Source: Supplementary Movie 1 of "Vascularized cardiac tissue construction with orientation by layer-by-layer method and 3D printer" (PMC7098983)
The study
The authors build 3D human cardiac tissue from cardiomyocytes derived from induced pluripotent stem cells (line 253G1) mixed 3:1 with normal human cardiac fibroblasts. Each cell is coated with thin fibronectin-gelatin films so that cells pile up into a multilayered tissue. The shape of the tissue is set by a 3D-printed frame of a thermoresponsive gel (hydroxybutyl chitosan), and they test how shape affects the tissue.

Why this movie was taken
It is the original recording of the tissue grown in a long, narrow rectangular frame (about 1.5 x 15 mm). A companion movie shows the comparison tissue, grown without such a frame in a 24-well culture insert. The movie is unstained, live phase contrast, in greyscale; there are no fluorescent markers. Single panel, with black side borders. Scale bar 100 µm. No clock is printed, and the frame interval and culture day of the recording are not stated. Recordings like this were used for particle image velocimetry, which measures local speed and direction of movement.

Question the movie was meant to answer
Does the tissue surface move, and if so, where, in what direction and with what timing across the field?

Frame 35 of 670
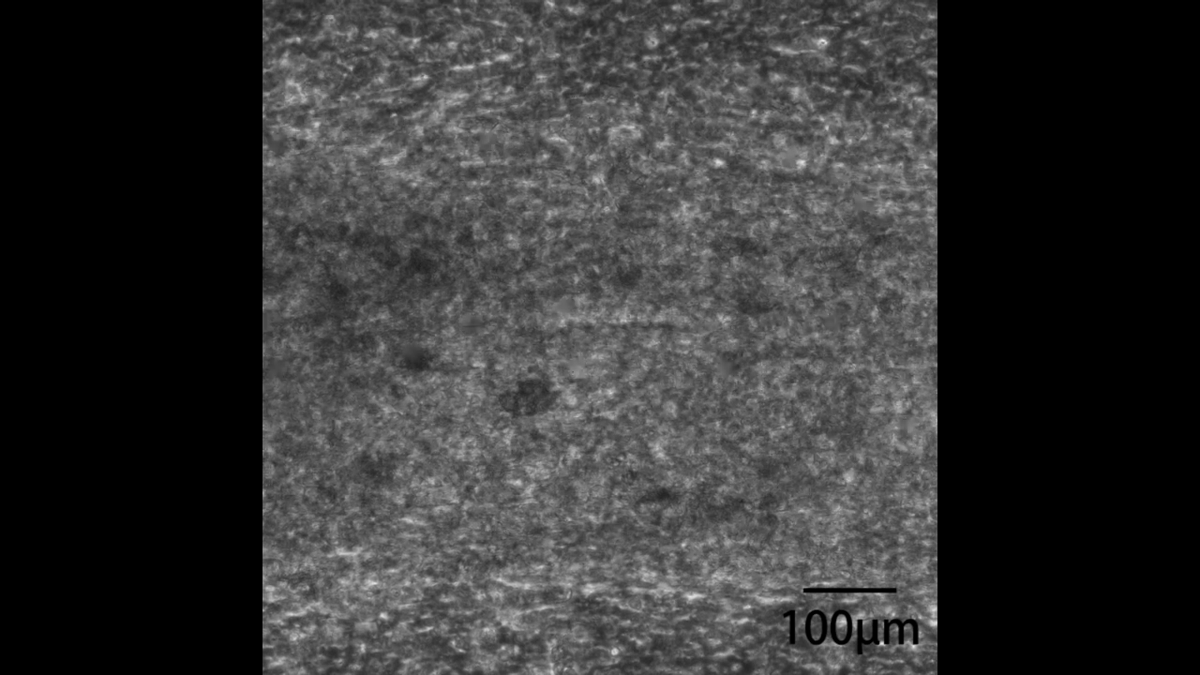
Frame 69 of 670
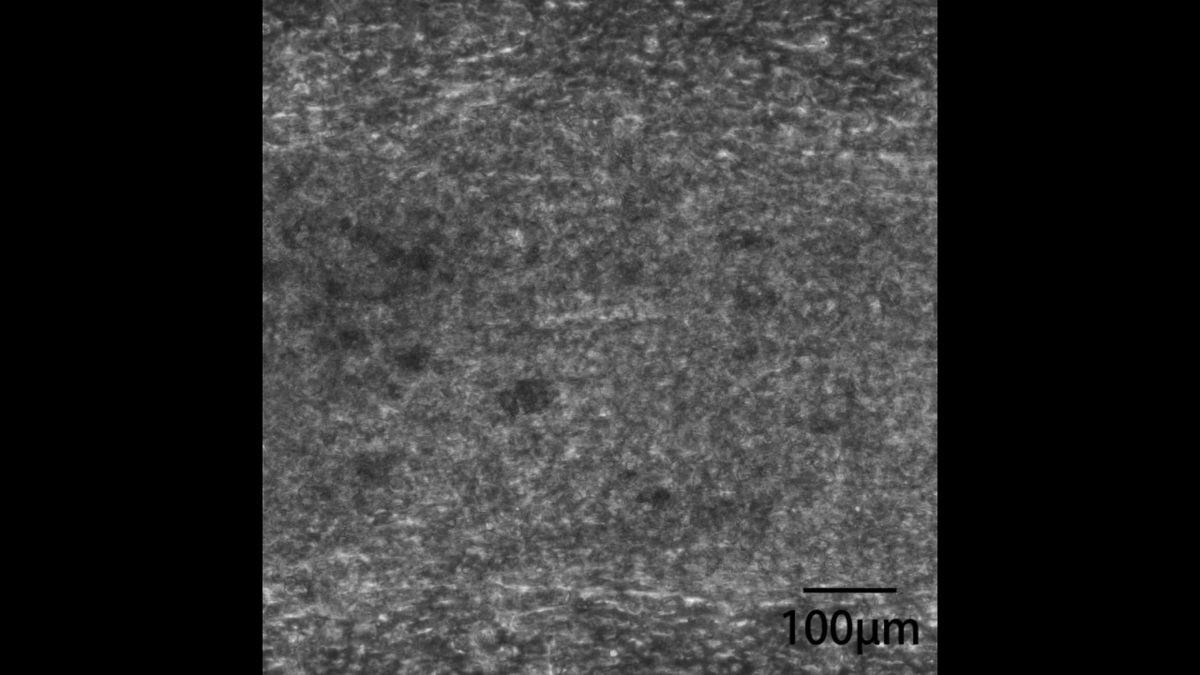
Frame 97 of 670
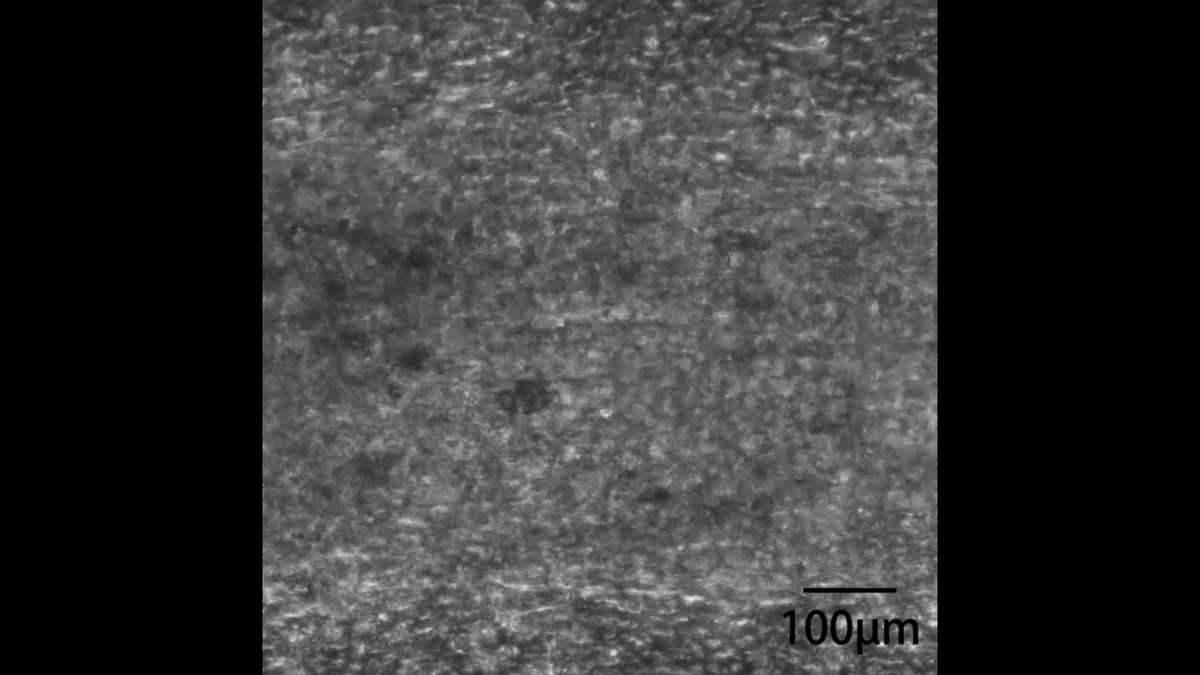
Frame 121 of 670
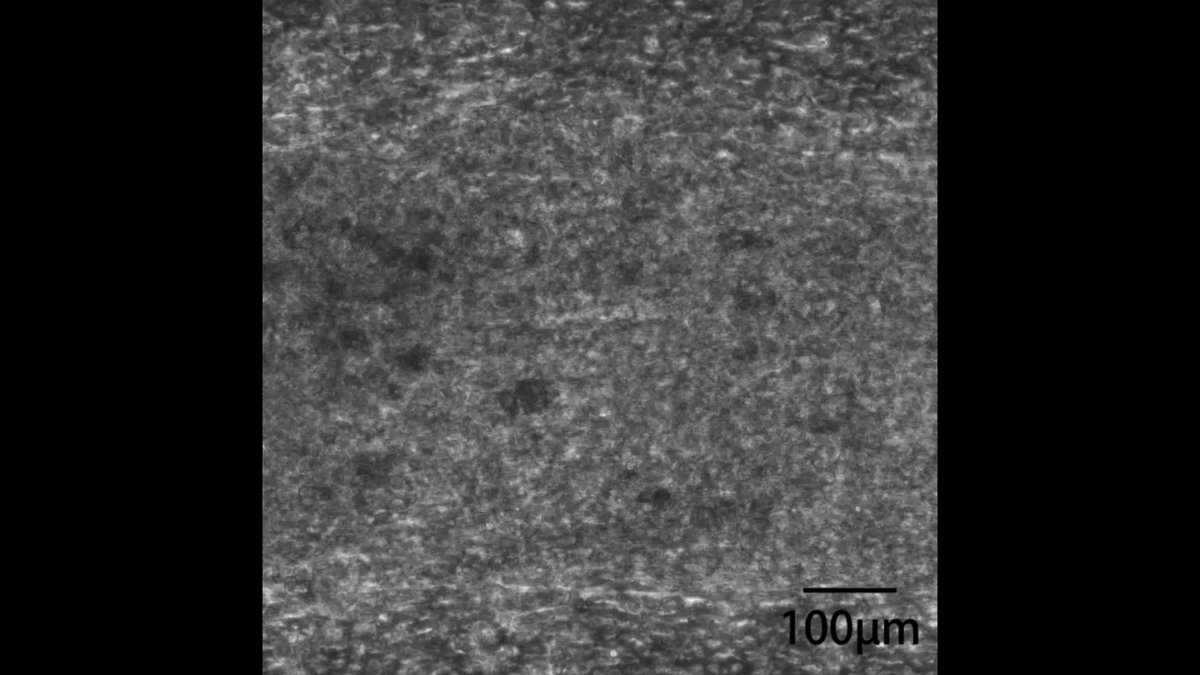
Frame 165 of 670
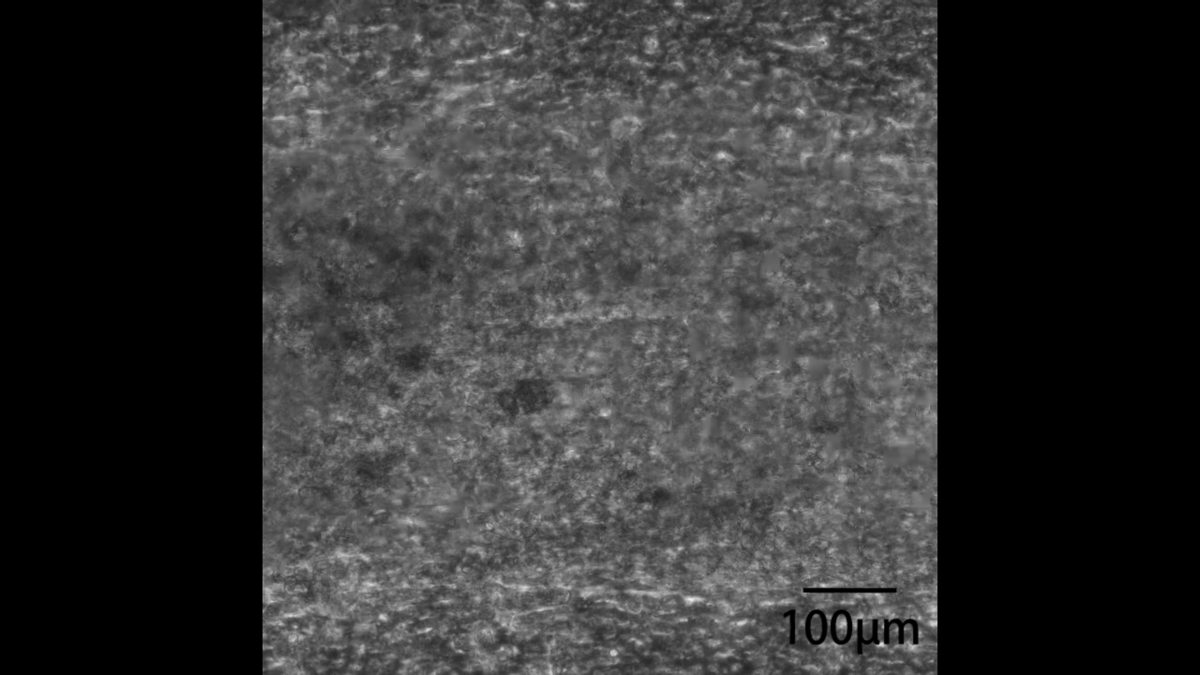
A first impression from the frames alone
The most mobile band may be carried passively while shortening is concentrated in the granular zone beside it. Seen: landmarks in the streaked band move about 10 µm inward, the bright spot farther in moves about 5 µm, and the dark clusters only 2–3 µm. In the kymograph, lines through that flank dip nearly in parallel in all ten beats, as if the band slides as a slab. Inference: shortening is the gradient of displacement, so the largest motion marks where little local shortening occurs. The steep drop lies between the band and the clusters. From the close-ups this is very roughly 5% over about 100 µm, above the 2–3% average across the interior. This would make 'active flank' a misleading name: the contractile tissue may be the quiet-looking granular middle, with the aligned streaks a passive, perhaps fibroblast-rich, border. A speed map alone, as PIV gives, would point to the wrong place.

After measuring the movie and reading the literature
Beating tissue strip narrows inside, stretches at edges
In all 10 beats of one lab-grown heart-tissue strip, the inside narrowed by 2–4% while both visible margins stretched; the fastest-moving band lies where stretch turns into narrowing and is not a rigid slab, and the movie cannot show which cells pull.

What the idea needs most, a stain of the same field or a release of the edge, cannot be done from these files, so whether the band is passive remains untested. One test that could be run went against it: the band is not a slab.

The movie shows one framed strip of human iPSC cardiomyocytes and fibroblasts contracting ten times. The reader saw that the streaked flank moves most and proposed that it is carried by shortening in the granular zone beside it.

The displacement pattern is real. The flank moves about 10 µm inward; motion falls past the middle and reverses at the far edge. Flow and block matching agree over most rows, an artificial warp is recovered, and rest frames give almost no strain.

Strain gives a different picture from the reader's. In 10 of 10 beats, and in each third of the width, the upper margin stretches (mean 6.3%), the lower margin stretches (2.5%), and all four interior segments narrow (2.3–4.2%). Averaged over the width the band has almost no strain, but by thirds it is -3.0, -1.1 and +3.4%: stretch passes smoothly into narrowing along an oblique line. Nor is narrowing always strongest beside the band: it is in 10, 7 and 0 of 10 beats in the left, middle and right thirds, and local fits find an equally strong zone near y 388, where methods disagree.

The best explanation is a strip narrowing against tethered margins, with most motion where the two meet. A displacement maximum has zero gradient by definition, so it says nothing of cell activity. Strain was measured across the strip, whereas the cells lie along it; along the strip there is little net strain, while band and core slide oppositely. Active cells held at constant length are as compatible as passive ones. Timing is mixed: one inner zone slightly leads the band, another lags.

Stains of other samples show a troponin-poor fringe, which fits a passive outer margin, and a bright troponin bundle just inside it, which does not fit a passive band. Movie 2, unframed, has no coherent band but is not a replicate.

The paper plots velocity, with this fast band, and treats speed as contractile function; I found no strain map. Strain mapping of heterogeneous engineered heart tissue is established (PMC10965069). What is left is a modest case, in one tissue, of a speed map that is not a contraction map.

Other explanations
1. Passive streaked border, contractile granular core (the reader's idea). Outer margin passive: about 35%. For: stretched in 10/10 beats; Supplementary Fig. 2, another sample, shows an F-actin-positive, troponin-poor fringe. Against: active but weaker tissue would stretch too. Whole band carried passively: about 12%. Against: there is no strain-free slab in any third, its left third narrows by 3.0%, and in Supplementary Fig. 2 a bright troponin bundle lies just inside the fringe.

2. Aligned band active but held at nearly constant length, about 35%. For: net strain along the strip is within ±0.7% by segment, and band and core slide in opposite directions. Against: local fits give row means to -1.3%; tension was not measured.

3. Out-of-plane motion or sliding layers contribute, about 30%. For: poor correlation in the core. Against as the whole account: two methods agree over most rows.

4. Artefact of tracking: under 5% for the stretched margins and narrowed interior; about 25% for the exact position of the strongest interior zone, where methods disagree.

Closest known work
PMC10965069 (MicroBundleCompute, opened in passages), the nearest: displacement and subdomain strain from phase contrast or brightfield movies of beating iPSC cardiac microbundles, with synthetic passive inclusions, arguing that heterogeneous strain is informative. Same: method, and the caution. Differs: microbundles on other platforms, not a gel-framed LbL strip. 
PMC13492994 (opened in passages): strain and heterogeneity metrics over many microbundles. 
PMC7098983 (source, opened): velocity only. 
PMC11888419 (search result only, not opened): spatially varied engineered tissue.
Left as new: only the stretched-margin, narrowing-interior profile of this one strip.

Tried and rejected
My own first reading, a plateau with near-zero strain, failed when the field was split into thirds. 'Strongest narrowing beside the band' failed in the right third (0/10 beats) and in local fits. Inner strain leading the band failed for y 300–460. Single-block tracking failed in the core (correlation about 0.3). Local 64-px patches repeat between beats, but forward-backward error and weak early-phase agreement (r 0.2–0.8) bar their use. A scale read from lettering was corrected; one timing run returned nothing. Only every second frame was decoded, limiting timing.

